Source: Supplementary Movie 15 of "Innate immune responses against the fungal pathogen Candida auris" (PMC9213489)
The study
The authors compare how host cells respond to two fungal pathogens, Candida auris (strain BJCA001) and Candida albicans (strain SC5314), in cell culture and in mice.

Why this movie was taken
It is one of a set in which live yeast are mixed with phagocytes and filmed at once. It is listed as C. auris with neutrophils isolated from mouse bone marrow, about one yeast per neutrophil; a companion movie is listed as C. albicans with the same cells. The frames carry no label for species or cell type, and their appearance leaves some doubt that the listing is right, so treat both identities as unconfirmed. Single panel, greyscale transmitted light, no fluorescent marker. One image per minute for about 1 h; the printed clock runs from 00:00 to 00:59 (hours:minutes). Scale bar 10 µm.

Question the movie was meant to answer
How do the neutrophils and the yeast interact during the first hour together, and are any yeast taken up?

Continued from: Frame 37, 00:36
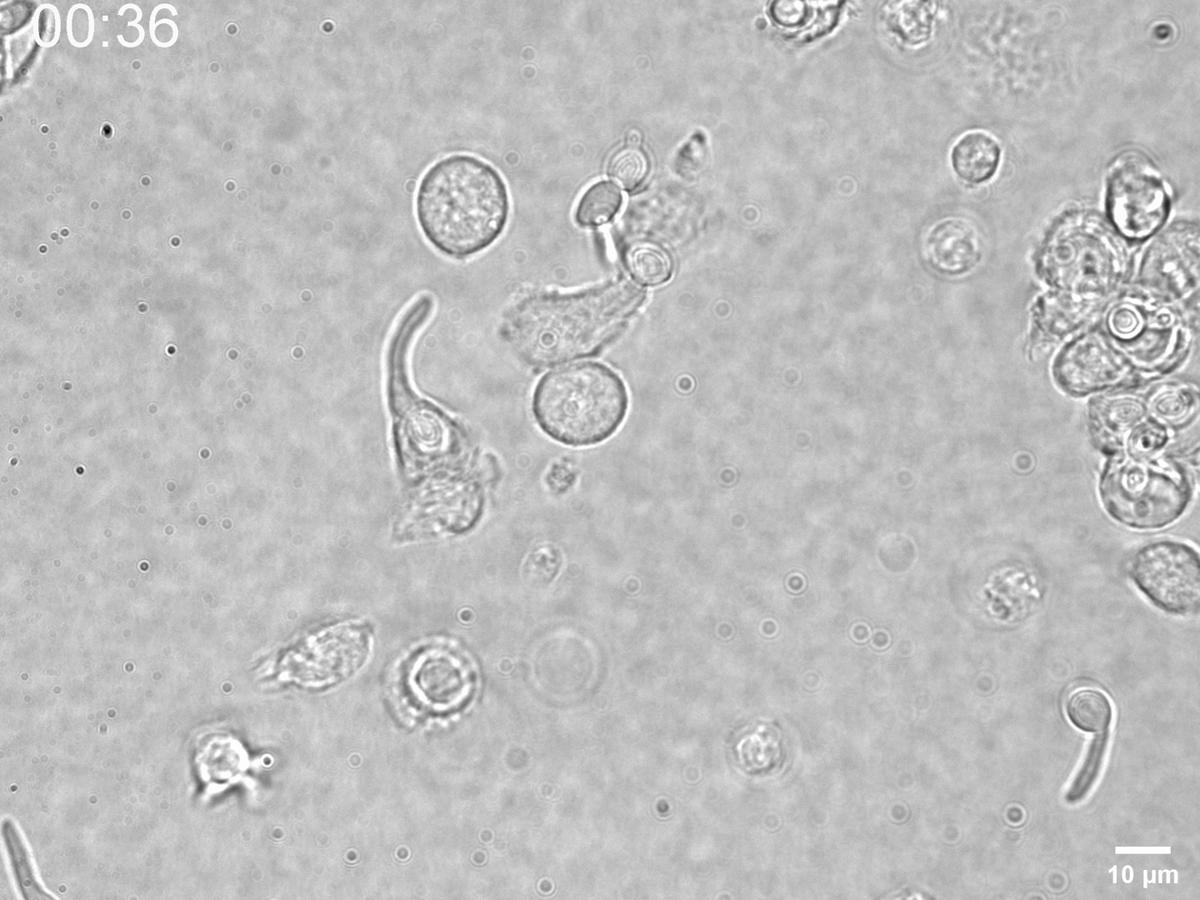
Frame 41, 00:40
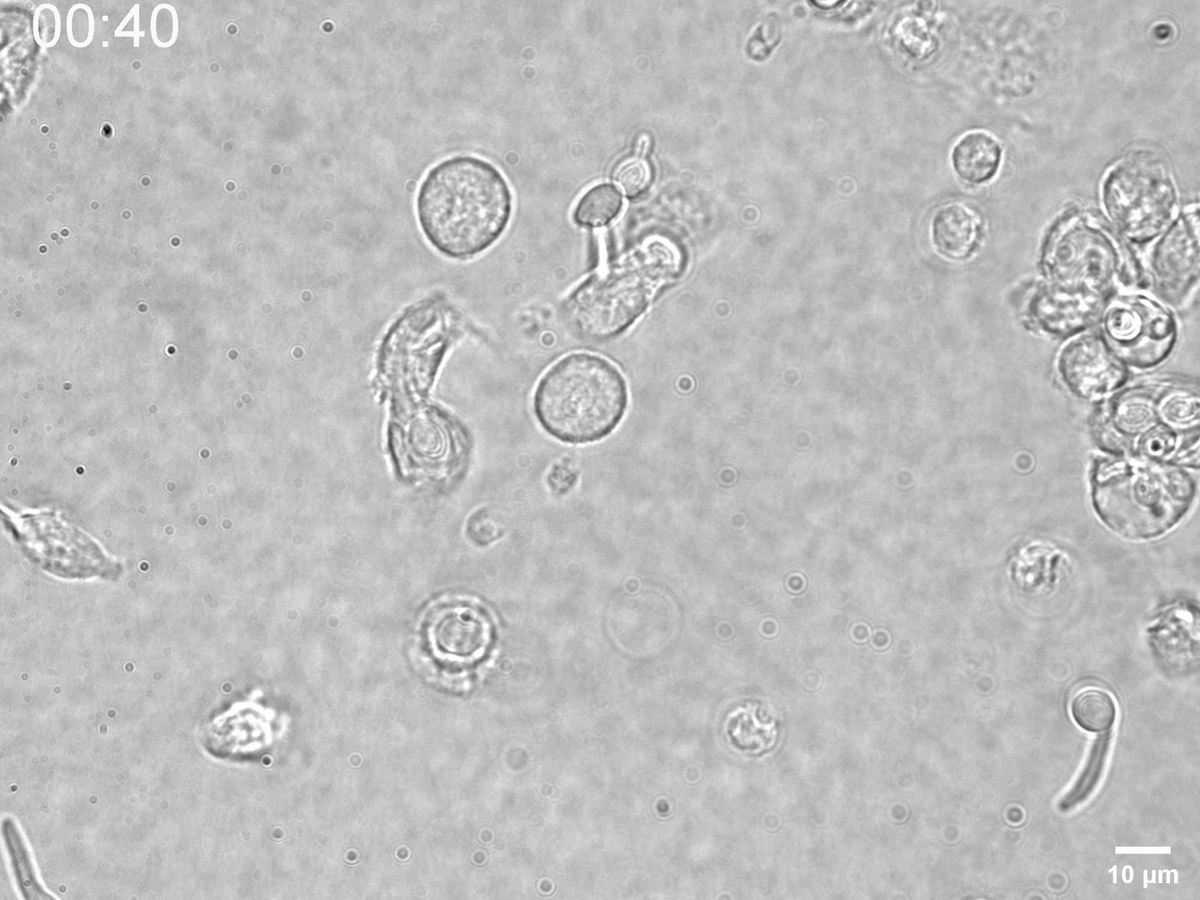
A second phagocyte has attacked the long germ tube from its free end. The joiner leaves the first host's rear by 00:37, probably crawling about 25 µm to rest beside the large round cell, and by 00:38 it caps the tube tip with a side process still stretched toward its last stop. By 00:40 it lies compact along nearly the whole tube, while the first host keeps the mother, so its departure was not the end of recruitment. Two cells sharing one fungus may compensate for prey too long for either, but I cannot see whether membrane seals around it.

The wedge-shaped phagocyte withdraws its far edge from 00:38, leaving small fragments, and contracts onto its germ-tubed yeast. By 00:40 the mother's outline appears inside its margin, making engulfment likelier than simple overlap. The nearby upper pair has grown a tube of its own toward this same host, from about 8 µm at 00:36, and its tip meets the host's margin by about 00:39. The host is therefore touching a second fungus while still drawing in the first.

In the host cluster, rounded outlines stay within host cells, supporting retained cargo. Not every phagocyte is recruited: one crawls away at about 12 µm per minute, while the lone germ-tubed yeast remains untouched.

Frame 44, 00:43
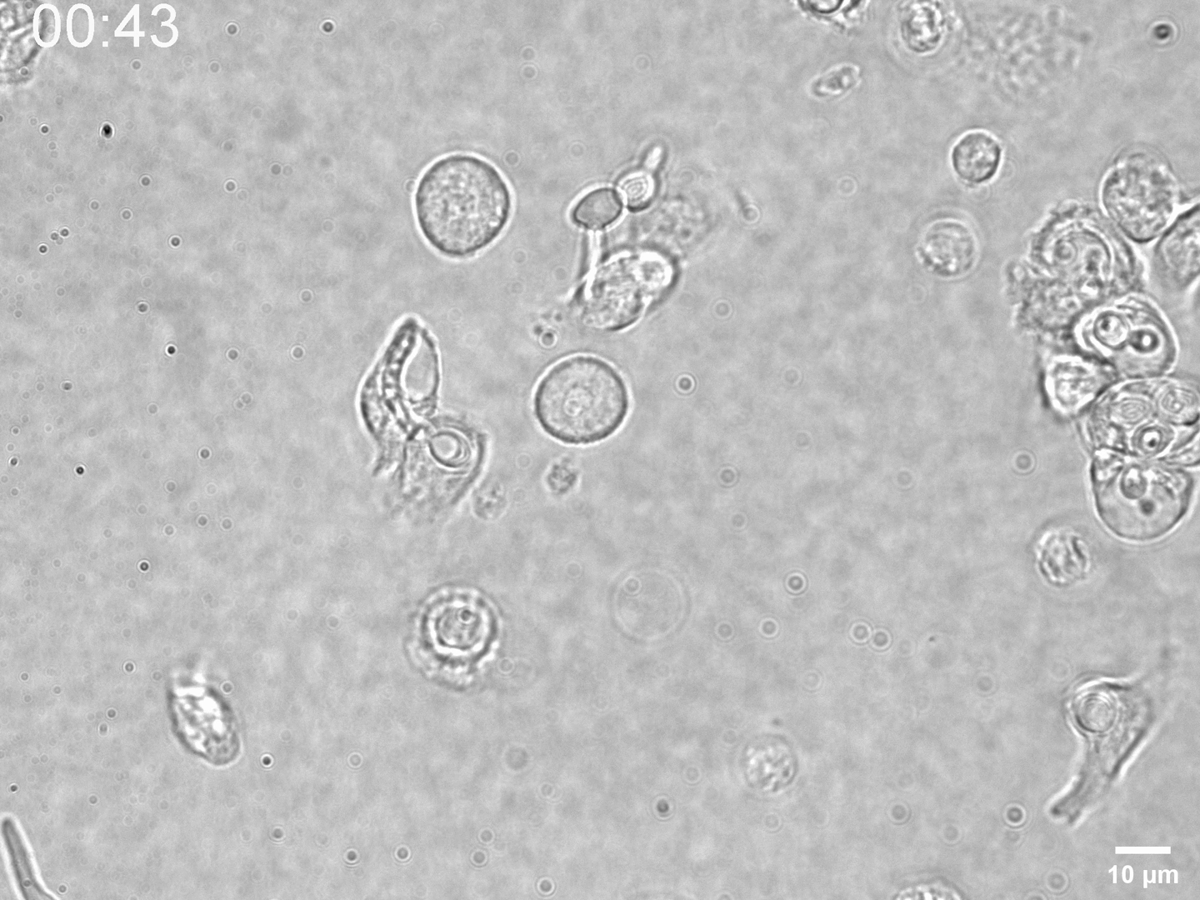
The lone germ-tubed yeast, passed over for so long, is now captured. A phagocyte, probably the one at the nearby edge at 00:40, reaches its neck by 00:42 and by 00:43 has stretched along the tube and around the mother, about 25 µm of fungus. So this yeast was probably recognisable all along, and the earlier passers-by never made adequate contact. Such rapid spreading fits receptor-triggered actin advance along the wall, but a sealed phagosome is not shown.

On the long-tubed yeast, the mother's outline sharpens inside one host, which spreads a thin veil. The partner covering the tube becomes pointed and opens a smooth, granule-free space, perhaps a vacuole or a gap beside the bent tube.

The wedge-shaped host now handles two fungi at once. Its first yeast stays inside as a rounded outline, while its margin advances over the end of the upper pair's tube, about 12 µm long; both yeast bodies of that pair stay outside. In the cluster, hosts keep their rounded inclusions, some perhaps vacuoles rather than yeast, while an adjoining phagocyte elongates, rounds up and flattens again without leaving.

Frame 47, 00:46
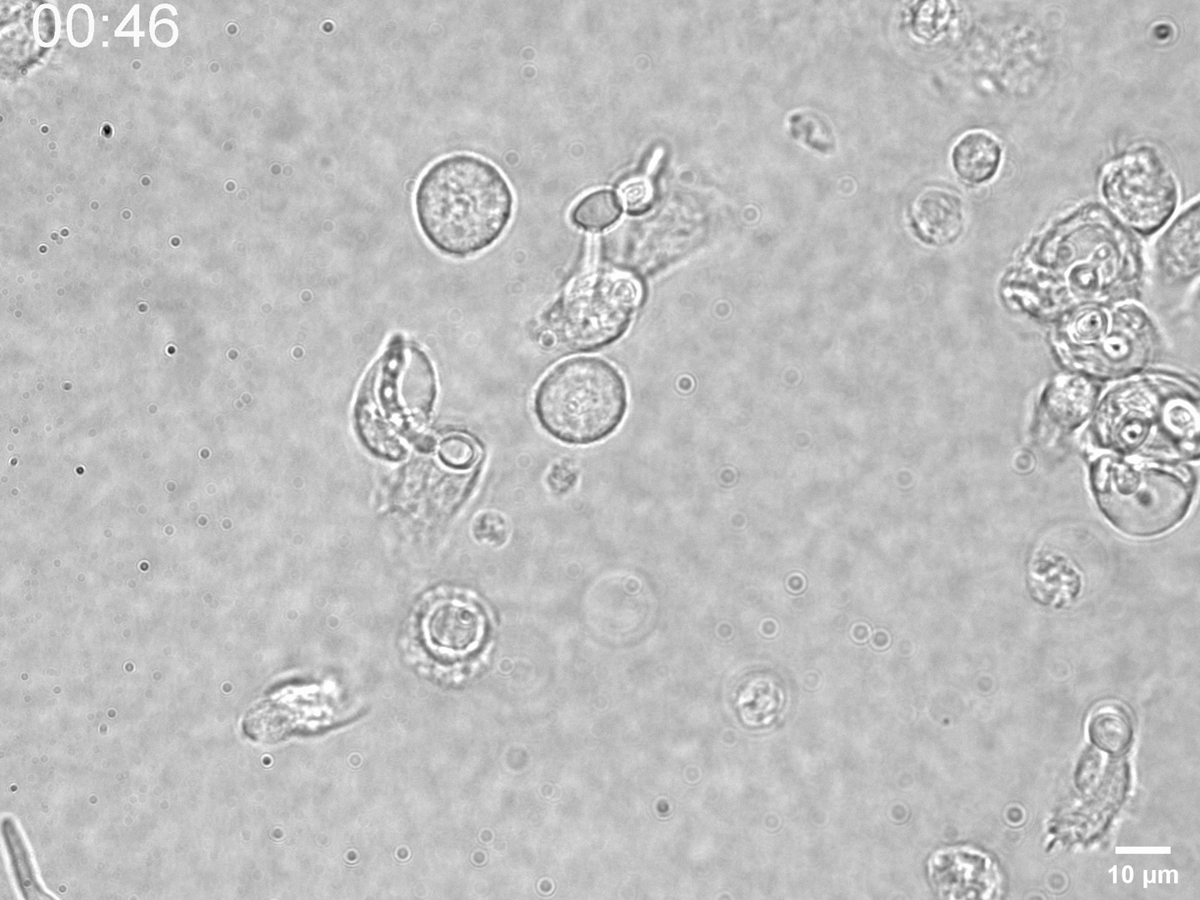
Phagocytes are now tightening around fungi they already hold, but captures remain incomplete. On the lone germ-tubed yeast, the host withdraws its side sheet and shortens along the tube, leaving the mother bulging from its end by 00:46. I cannot tell whether a thin membrane still covers her, so my 00:43 reading of a host stretched around the mother may overstate uptake. The oval outline behind her could be a vacuole or fungus.

On the long-tubed yeast, the smooth space beside the tube persists. The mother stands out as a sharp oval where the two hosts meet, while her first host thins to a faint sheet, so the firmer grip may be shifting to the cell on the tube.

The wedge-shaped host slides slightly along the upper pair's tube. Its first yeast remains inside as a round, bright-edged outline, good evidence of retained cargo, but the pair's two yeast bodies stay outside.

In the cluster, the upper host retracts its ruffled fringe into a compact lobe while a bulb-and-neck outline persists inside, possibly a swallowed yeast with its germ tube. The lowest host keeps a large granule-free space, probably a swollen vacuole. The small neighbour stretches along the hosts at 00:45, then rounds up, showing labile adhesion. Elsewhere, one phagocyte rounds up, reorients and crawls, reaching no yeast.

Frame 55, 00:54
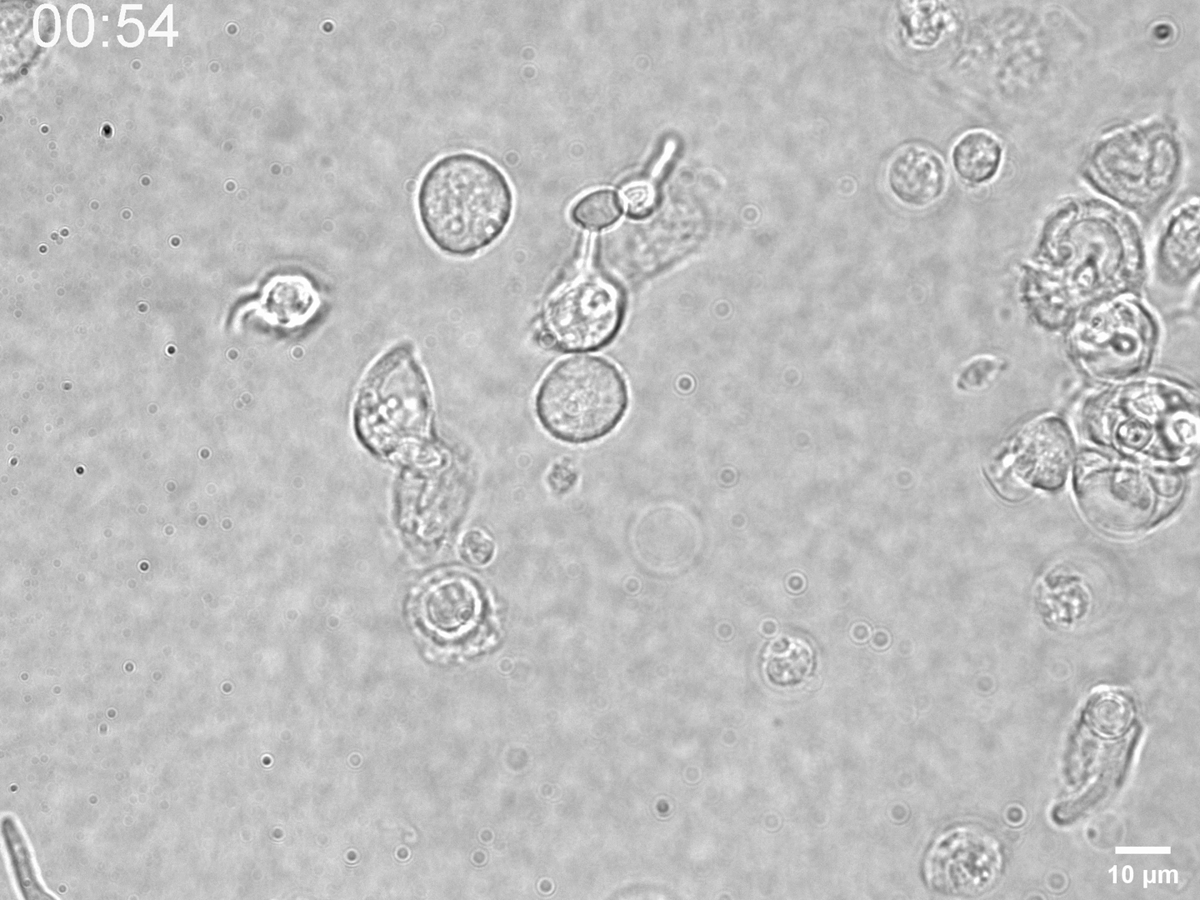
The phagocytes keep working on fungus they already hold, but the lone germ-tubed yeast is still too long for its host. Its mother bulges free at 00:47; from 00:49 the host's margin climbs part-way around her, slips back by 00:51, and borders her again by 00:54. Meanwhile the tip of her tube protrudes from the host's opposite end from 00:49, by roughly 8 µm at 00:54. Membrane gained at one end is not matched at the other, so any phagosome around this roughly 25 µm fungus is still open.

On the long-tubed yeast, the smooth space narrows from 00:50 but is not gone by 00:54. The mother's oval blurs near 00:51 and is clear again by 00:53, now against the tube's host, while her first host lies as a faint sheet. The fungus may be passing from one host to the other; breakdown or killing is not shown.

The wedge-shaped host rounds up with its first yeast still inside and the upper pair's tube still entering it. The sister yeast's free tube lengthens from about 7 to 9 µm, so holding one partner does not stop the other's growth.

Cluster hosts keep their inclusions without obvious breakdown or escape. Their small neighbour spreads, elongates and rounds up again. A crawler moving about 20 µm per minute briefly touches the long-tubed group at 00:48, then moves on and rounds up with a tail.

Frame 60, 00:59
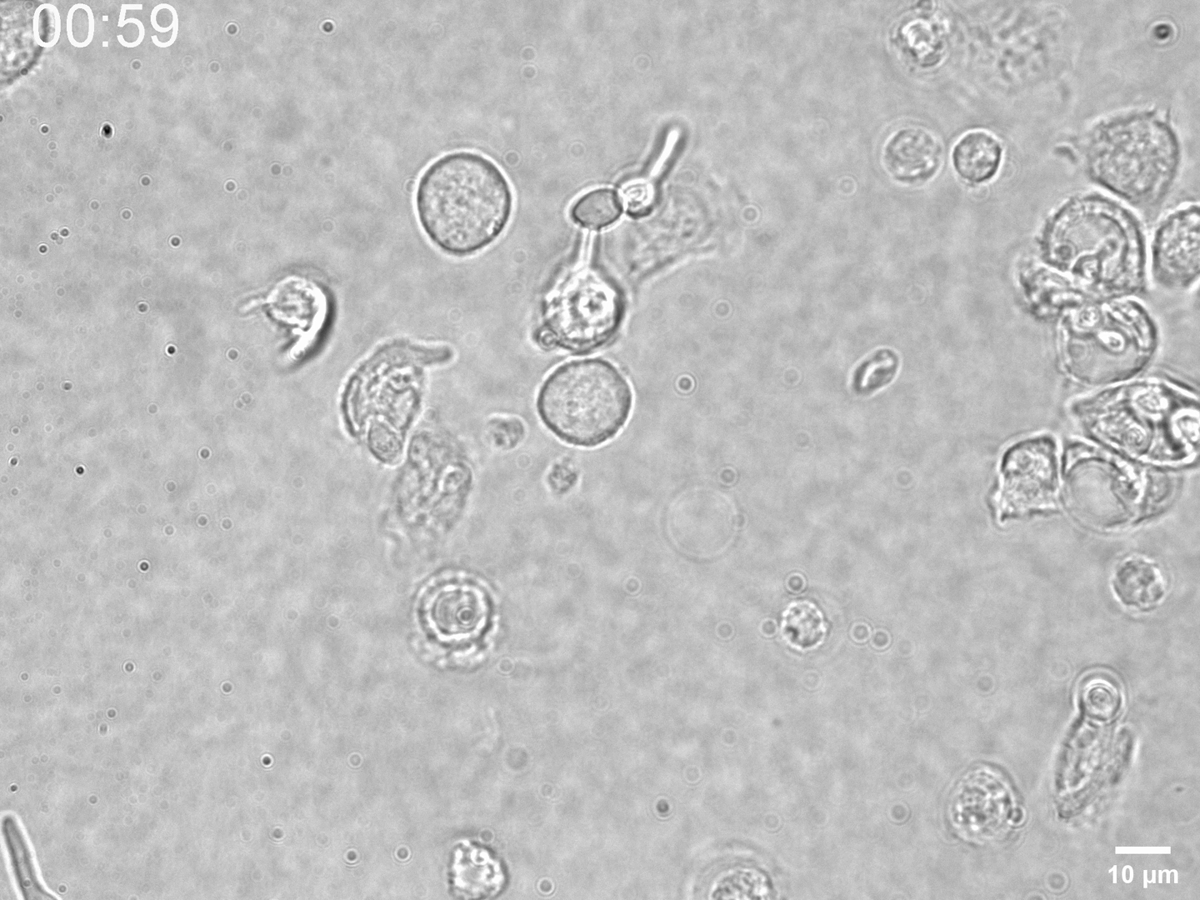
The hosts keep their fungi but have not secured them, so the hour ends with capture ahead of complete engulfment. At the lone germ-tubed yeast, the host shifts toward the tube: by 00:57 its ruffled edge covers the tip that was exposed before, and the mother, bordered by the host until 00:56, bulges out as a round body beyond its neck by 00:59. Covering one end uncovers the other, though a tight membrane could still cover her.

On the long-tubed yeast, the tube's host loses its smooth space at 00:55. From 00:56 a curved, blunt-ended process extends from where the tube's tip had lain, about as wide as the tube (3 to 4 µm). An oval of about the mother's size lies at the other end and by 00:59 sits within this host's margin, clear of the first host. This is probably the bent tube with its mother, now held mainly by one cell; a host protrusion is also possible. Macrophages fold *C. albicans* hyphae using actin and myosin II (PMC8053999).

The wedge-shaped host keeps its first yeast inside, while the upper pair's free tube reaches roughly 10 to 11 µm, so growth continues beside a flattened phagocyte. The cluster's small neighbour stretches away at 00:57, then recoils.

The movie thus supports probable uptake of some yeast, without demonstrated killing. Germ tubes within an hour, which *C. auris* rarely makes, favour *C. albicans* over the listing.

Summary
Phagocytes find fungus by crawling and contact, then advance membrane along it, probably driven by actin, while the yeast polarise and lengthen. Host cells began mostly rounded at 00:00, and by 00:10 one was crawling at about 20 µm per minute. Around 00:14 one probably took up an isolated yeast, and another began wrapping the yeast chain, whose last free cell lay within a host margin by 00:31.

Germ-tube-like outgrowths were visible by 00:17 and on several yeast by 00:27. The longest grew to about 20 µm by 00:32 while a phagocyte held its mother cell. Short targets fell faster: two hosts covered the right-hand pair by 00:25 and looked loaded by 00:27. Other phagocytes then gathered there, forming a cluster by 00:36. A large cell drew in a short-tubed yeast by 00:40 and kept it to 00:59.

Long targets led to sharing or incomplete capture. A second phagocyte covered the long tube by 00:40. The lone germ-tubed yeast, passed over earlier, was seized by 00:43, but its tube tip protruded from 00:49 to 00:56 and its mother bulged out by 00:59. No killing or escape from inside a host was demonstrated.

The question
The movie answers this partly. Interaction is clear: phagocytes crawl, touch, grip, share and cluster around yeast. Contact does not always lead to capture, and directed chemotaxis is unproven.

Uptake of some yeast is probable. The best evidence is the right-hand pair (00:24–00:27), the chain (by 00:31) and the large cell's yeast (00:40–00:59), whose outlines persist within hosts, plus the isolated yeast that vanishes after a phagocyte passes (00:14–00:17). The lone yeast shows tight but incomplete capture. Transmitted light cannot separate a sealed phagosome from overlap.

The listed species is probably wrong. *C. auris* is described as growing as yeast or pseudohyphae, without true hyphae (PMC6384714), yet germ tubes form here. In the companion mouse-neutrophil movie, listed as *C. albicans*, the yeast are smaller and only bud. The same reversal appears in the mouse-macrophage and human-neutrophil pairs, so the two species labels may be exchanged. The hosts look more like those of the companion neutrophil movies than the widely spread macrophages, but some are large, so host type stays unconfirmed.

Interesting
Two phagocytes share one long germ tube from opposite ends (00:36–00:40), and by 00:59 the fungus seems bent and held mainly by the second. Macrophages fold *C. albicans* hyphae using actin and myosin II (PMC8053999); these hosts may do likewise. I am confident of the sharing, less so of the transfer and folding. Labelled fungal wall and F-actin in 3D would test it, with actomyosin inhibitors.

Germ tubes keep growing while one part of the fungus is held: the long tube from 00:24 to 00:32, and the upper pair's free tube from 00:46 to 00:59. Partial capture may leave the exposed tip undamaged. I am fairly confident of the growth. Tip tracking with a viability dye and an oxidant reporter could show whether attack is local.

Large round cells respond unequally. One deforms near a germ tube (00:33–00:36), another flattened by 00:10 with no visible yeast touching it, and others stay round to 00:59. Tip contact may therefore be one trigger among several, or the cells may differ in type or maturity. I am confident of the difference, unsure of its cause. Ly6G and F4/80 staining, plus placing germ tubes against chosen cells, would separate these.

